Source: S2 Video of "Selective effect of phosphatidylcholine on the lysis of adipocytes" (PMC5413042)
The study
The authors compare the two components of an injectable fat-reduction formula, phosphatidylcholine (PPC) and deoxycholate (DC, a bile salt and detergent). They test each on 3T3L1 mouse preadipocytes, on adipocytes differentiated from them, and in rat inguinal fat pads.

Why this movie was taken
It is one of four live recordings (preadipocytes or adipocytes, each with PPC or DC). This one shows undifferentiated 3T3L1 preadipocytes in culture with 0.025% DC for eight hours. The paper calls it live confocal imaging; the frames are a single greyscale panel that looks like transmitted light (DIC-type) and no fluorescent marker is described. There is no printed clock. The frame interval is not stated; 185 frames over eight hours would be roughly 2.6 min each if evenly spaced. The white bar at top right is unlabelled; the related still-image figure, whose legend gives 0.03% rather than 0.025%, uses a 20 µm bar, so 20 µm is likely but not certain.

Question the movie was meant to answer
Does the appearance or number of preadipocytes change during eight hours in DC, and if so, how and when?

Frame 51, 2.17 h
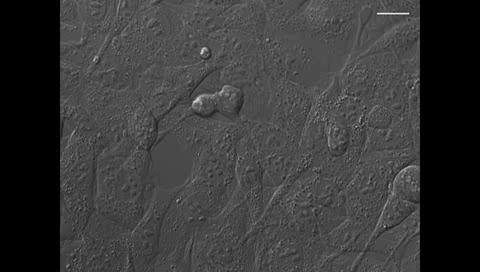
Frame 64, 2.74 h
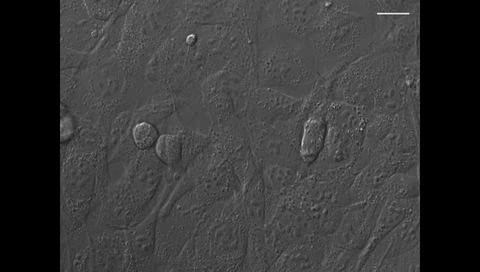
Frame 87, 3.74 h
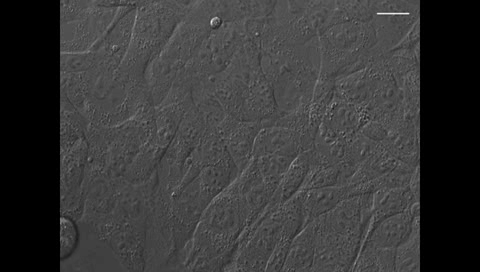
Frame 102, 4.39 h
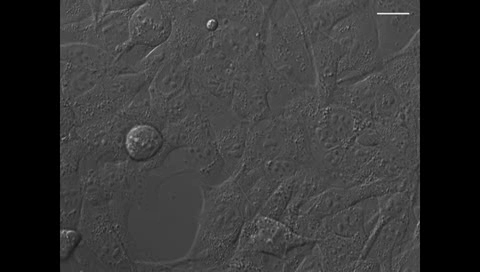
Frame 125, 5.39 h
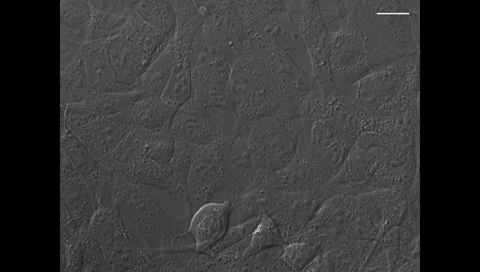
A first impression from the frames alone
Rounding-to-division time appears to lengthen with time in DC. Seen: the central, left and right cells dividing between about 2.1 and 2.8 h go from first raised shape to cleavage in roughly 20-30 min. Later cells mostly take longer: the lower-left sphere over an hour, the cell above the gap and the lower-right cell about 50 min, and the upper-right cell about 50 min with a band held for 25 min or more. The upper-left teardrop is an exception at about 30 min. The last two candidates stay undivided for at least about 80 min (upper left) and over 2.5 h counting from the first teardrop (lower sphere). The notes treat the lower sphere as an isolated case, but it may be the tail of a drift. Inference: cumulative DC (oxidative stress, energy loss, membrane or cortex effects) could slow spindle assembly or checkpoint satisfaction without killing cells. Established knowledge: mitotic duration is a sensitive stress readout, and light dose, cooling or evaporation can also lengthen it. The sample is about ten cells, and undivided cells are censored at the movie's end.

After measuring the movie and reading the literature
Later-dividing cells take longer to split
In one recording, five early-rounding fat-precursor cells split after similar short waits, five later ones waited about one and a half to two and a half times as long and two more had not split by the end, but without an untreated movie this cannot be pinned on the drug, and the paper contradicts itself about which drug was used.

What cannot be tested comes first: there is no untreated movie and no low-light arm, so the cause is open. One measurement also goes against the trend: the other preadipocyte movie has an early division of about 21 frames, and adding it makes the relation non-significant (p = 0.10).

Within this movie the change is visible. Counting from first retraction to first furrow, 5 of 5 cells rounding before frame 60 split after 8-10 frames. 5 of 5 dividing cells that rounded after frame 70 needed 14-25 frames, and 2 more were undivided at the end. The two groups do not overlap, and a permutation allowing any split point gives p = 0.009. A contrast-based onset gives the same order for the cells tested. Scoring was unblinded, in one field, and two or three cells touch the edge.

The reader called it a drift. It looks more like a step: the five later divisions show no further lengthening (rho -0.10). Neither undivided cell shows a convincing chromosome plate, and the lower one may not be mitotic at all.

The delay falls before anaphase. Elongation and separation take the same two or three frames in early and late cells, which argues against cooling or a changed frame interval. A checkpoint delay would fit, but no marker tests it.

Light is at least as good a suspect as the compound. Published work found longer mitosis in cells entering later under strong or frequent illumination (PMC10620154). Against this, the light dose here is unknown, and the long division in the other movie came early. The deoxycholate reading draws only indirect support from the toxicity at 0.03% and the sparse cells at 24 hours.

The compound's identity is itself in doubt. All four preadipocyte panels of Figure 2C match the opposite movie, turned top to bottom, whereas the adipocyte panels match their own labels. Either the figure or the videos are swapped. The '8 hour' panel also matches frame 97 of 185, so if the figure's time is right the interval is about five minutes: early divisions then last 40-50 minutes, later ones 70-125.

The paper reports no division timing, and its 8 h and 24 h stills do not show it. What remains new is one small case of a known kind of lengthening. The label and clock conflict is probably more useful to anyone reusing these videos. A vehicle arm at equal light, with a chromosome marker, would decide the cause.

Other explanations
1. The added compound delays anaphase, ~0.25. For: toxicity at 0.03% at 8 h and fewer attached preadipocytes at 24 h in 0.025% DC. Against: no vehicle movie; which compound this is, is disputed.
2. Chance or cell-to-cell differences, ~0.25. For: 10 divisions, one field, unblinded; pooled with S1's division p = 0.10. Against: any-split permutation p = 0.009.
3. Cooling or changed frame interval, ~0.05. Against: cleavage takes the same frames throughout.
Separate question: H may not be a mitotic arrest (~0.4). It keeps a granular interior and shows no convincing plate; the late line across it extends past its edge, like an overlying fibre. K shows no plate either. The step does not depend on H or K.

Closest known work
Nearest: PMC10620154 (opened, passages). Same: mitotic duration correlates positively with time of entry after imaging starts. Differs: RPE1 cells, fluorescence, controlled light, large samples, no bile salt. Left as new: only one small instance in 3T3-L1 cells, with unknown light and disputed compound.
PMC3261832 (opened, passages): PPC and deoxycholate on 3T3-L1 viability and flow cytometry; no live mitotic timing in what was read.
PMC12738901 and PMC8718804 (not opened, search abstracts): label-free mitotic timing as a phototoxicity readout; low blue light in PC3 cells, where mitotic delay was called insensitive, which counts mildly against the light reading.
Searches on deoxycholate and mitosis returned no matching paper; limited.

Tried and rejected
Steady drift: not supported within later divisions (rho -0.10). Splice, repeats, stage jumps: none found. Rate change: cleavage constant. Scoring bias in onset: contrast measure gives the same order, end frames still manual. Excluded as incomplete: right-edge cell ~44-57 and bottom-edge cell ~128-145. Excluded as non-mitotic: teardrop of frames 4-14 that respreads and a cell beside the gap at ~52 that flattens.

